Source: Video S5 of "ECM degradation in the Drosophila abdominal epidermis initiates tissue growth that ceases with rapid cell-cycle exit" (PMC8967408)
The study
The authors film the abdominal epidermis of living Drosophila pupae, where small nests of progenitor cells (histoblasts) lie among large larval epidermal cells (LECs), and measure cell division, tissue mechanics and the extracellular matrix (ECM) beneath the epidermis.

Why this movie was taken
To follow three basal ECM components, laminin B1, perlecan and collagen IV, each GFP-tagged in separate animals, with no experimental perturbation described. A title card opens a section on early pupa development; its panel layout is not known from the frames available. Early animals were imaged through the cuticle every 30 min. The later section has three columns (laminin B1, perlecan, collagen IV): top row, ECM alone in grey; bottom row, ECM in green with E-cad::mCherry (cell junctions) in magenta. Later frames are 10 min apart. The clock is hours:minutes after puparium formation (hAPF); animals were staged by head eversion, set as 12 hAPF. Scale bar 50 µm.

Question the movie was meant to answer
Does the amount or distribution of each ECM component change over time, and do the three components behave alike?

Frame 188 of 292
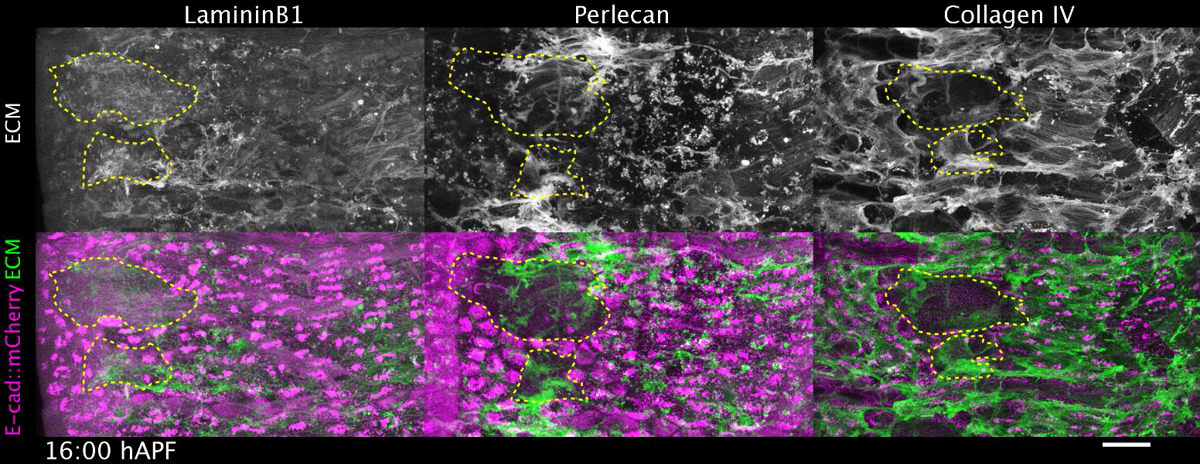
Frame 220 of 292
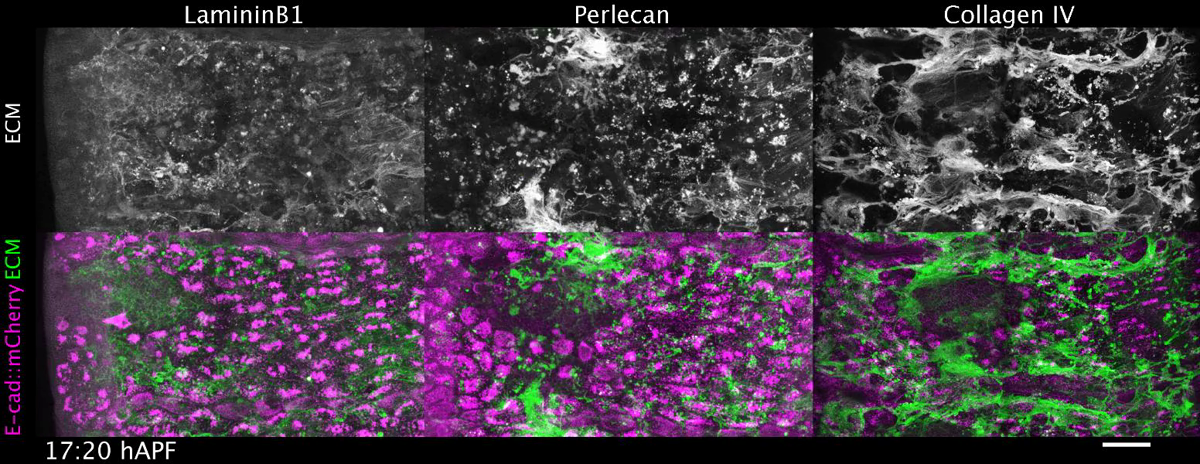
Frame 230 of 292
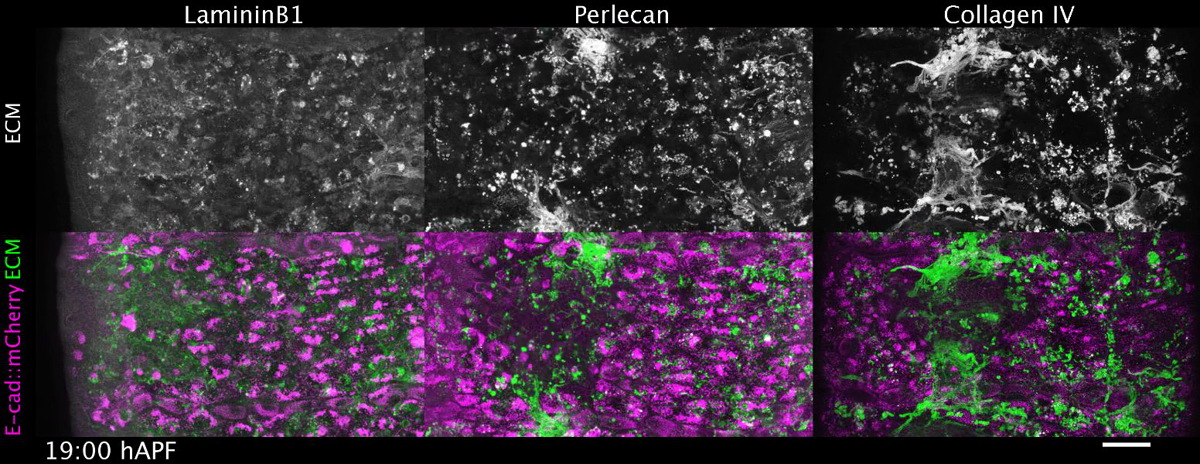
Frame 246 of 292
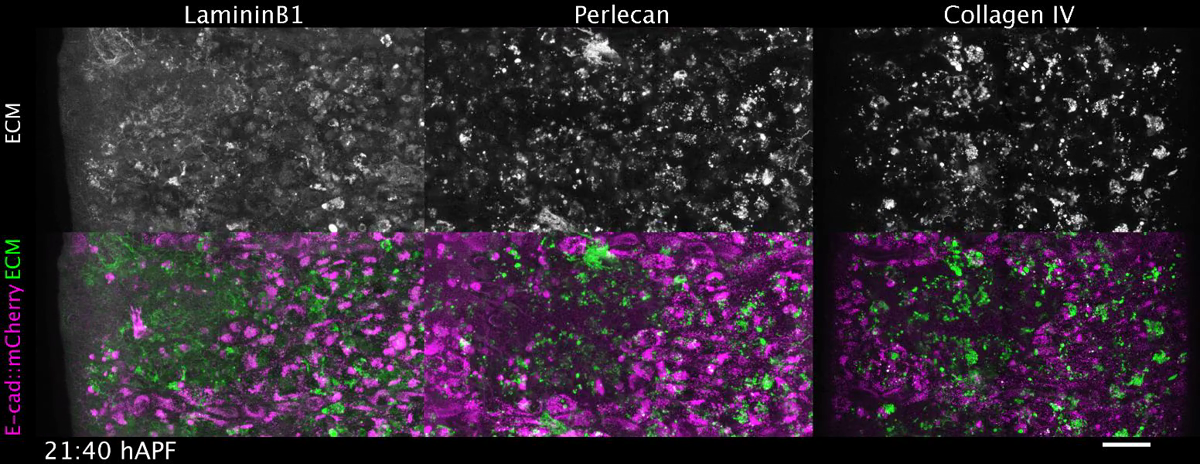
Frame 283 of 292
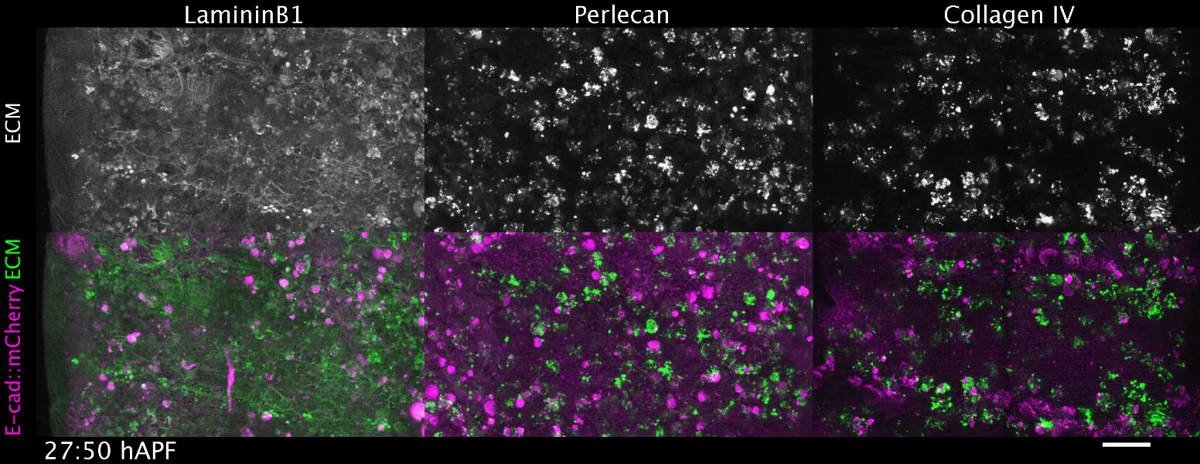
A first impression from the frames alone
Histoblasts spread over a laminin-only layer while perlecan and collagen IV show no visible sheet. Seen: laminin's fine haze lies under the larger nest at 16:00, is never lost, and spreads with the nest until it covers nearly the whole field by 27:50. Perlecan and collagen IV are reduced to separate clusters after about 25:00. Known: laminin can assemble at cell surfaces before collagen IV is added, and much collagen IV comes from fat body and haemocytes. Inference: histoblasts deposit their own laminin-rich, collagen-poor membrane, which could be softer and ease spreading. Thin layers of the other two may be hidden by bright clusters.

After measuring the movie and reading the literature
Laminin stays under spreading histoblasts, as already reported
While fly abdominal progenitor cells spread and replace larval skin, a faint laminin signal persists and widens with them in the one laminin animal shown, whereas perlecan and collagen IV shrink to scattered clumps; the authors already report and plot this difference, and who makes the laminin is untested.

What cannot be tested comes first: no side view after 16 h, no laminin manipulation and no old/new label were found in this movie or the figures opened. Who makes the laminin, whether it lies outside the cells, whether collagen IV is truly absent, and whether the layer is soft all stay untested.

The abdominal skin of the fly pupa is replaced as small histoblast nests spread and large larval cells (LECs) die. The first reader saw laminin haze widen with the nest while perlecan and collagen IV broke up, and inferred a histoblast-made, laminin-rich, collagen-poor membrane.

The observation holds in the one laminin animal. Haze was brighter in histoblast than LEC territory in 42 of 42 frames to 23:00 and 17 of 22 to 26:40; afterwards the nest fills the field and contrast vanishes (0 of 16). Perlecan passed in 1 of 80 frames. Collagen IV passed in 16 of 42 early frames, with fibrous remnants round the nest, and in 0 of 38 later. The laminin edge moved from 143 to 346 px and lay within 30 px of the tissue edge in 48 of 63 frames, disagreeing around 18-20 h. 'Never lost' is too strong: the nest centre dims from 84 to 59 before recovering to 66.

The paper already says this. Its text states that LanB1 is only partly lost under histoblasts while the other two go everywhere. Figure 4D plots it for three pupae per genotype, with a small late rise, and Figure S4C shows it. Figure S5 shows collagen IV reduced to clusters in controls and kept under TIMP; Figure 5 has no matrix label.

Is any laminin new? The nest centre brightens late while a control strip does not, agreeing with the paper's curve. But the total gained only 1.06-1.35-fold from the start while area rose 1.55-2.17-fold, after an early dip, and the LEC floor began rising near or before the edge arrived. Stretching of old laminin remains a serious rival, and laminin inside cells cannot be separated in projections.

'Collagen-poor' is also insecure. In the pupal notum collagen IV looked like punctae from above, yet side views showed a thin sheet. Laminin before collagen IV is the known embryonic order. Restarting that order in metamorphosis is a fair hypothesis, testable by histoblast-only LanB1 knockdown with side views, but this movie does not show it. The finding is real and its core is published, so interest is low.

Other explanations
1. Old laminin only, protected and stretched (about 35%). For: haze present at 16:00, nest centre dims, total nearly conserved (1.06-1.35-fold). Against: late brightening at nest centre without brightening of the control strip.

2. Much of the haze is LanB1-GFP inside histoblasts (about 30%, may coexist). For: projections cannot separate cell from matrix; overexpressed LanB1 is retained in the ER of neurons. Against: streaks and mesh rather than cell-shaped filling in zooms, at poor resolution.

3. A thin collagen IV or perlecan sheet is present but invisible (about 45%). For: in pupal notum a collagen IV sheet was missed in X-Y view and found in X-Z, strengthening from 14 to 20 h. Against: different tissue; collagen haze is lower in nest territory in all 38 late frames. A uniform dim sheet escapes this test, since both territories would share it.

4. Source is haemocytes, fat body or other tissue (about 35%). Haemocytes supply matrix in embryos; the bright clusters here are called haemocytes by the authors.

5. Display, drift or autofluorescence artefact (about 5%). Body edge drifts up to 27 px, far less than the 200 px advance; the control strip is steady; 1 of 80 perlecan frames exceeds the cutoff.

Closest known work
PMC8967408 (source; opened): the same finding, plotted for n=3 per genotype. New here is only the frame-by-frame edge tracking, with a weak hint of added laminin.

PMC10958205 (opened): nearest outside paper. Pupal notum; collagen IV looks like punctae in X-Y but forms a thin sheet in X-Z, enriched 14-20 h; authors think laminin likely present. Same metamorphic rebuilding; different tissue, no laminin imaged.

PMC5714436 (opened at passages): embryo; laminin first, then collagen IV, then perlecan; laminin incorporates without the others. Different stage, no surviving layer.

PMC10940166 (opened at passages): overexpressed LanB1 retained in the ER; bears on the intracellular rival only.

PMC5507772 (listing only, not opened): laminin rises and regulates follicle cell migration in the ovary.

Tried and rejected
Whole-panel mean mixes clusters and haze. Sigmoid edge fits had outliers and failed after 26:30; replaced by a two-level split. The 1.6-fold gain in integrated haze (18 to 26 h) was dropped as baseline-dependent: re-run from 16:40 it is 1.06-1.35-fold, with an early dip, and it breaks down at threshold +12. The earlier 'anterior edge' control sat at a fixed position while the body edge moved; a strip that follows the edge replaced it. The TIMP movie has no ECM channel. Zooms could not separate membrane from intracellular signal.

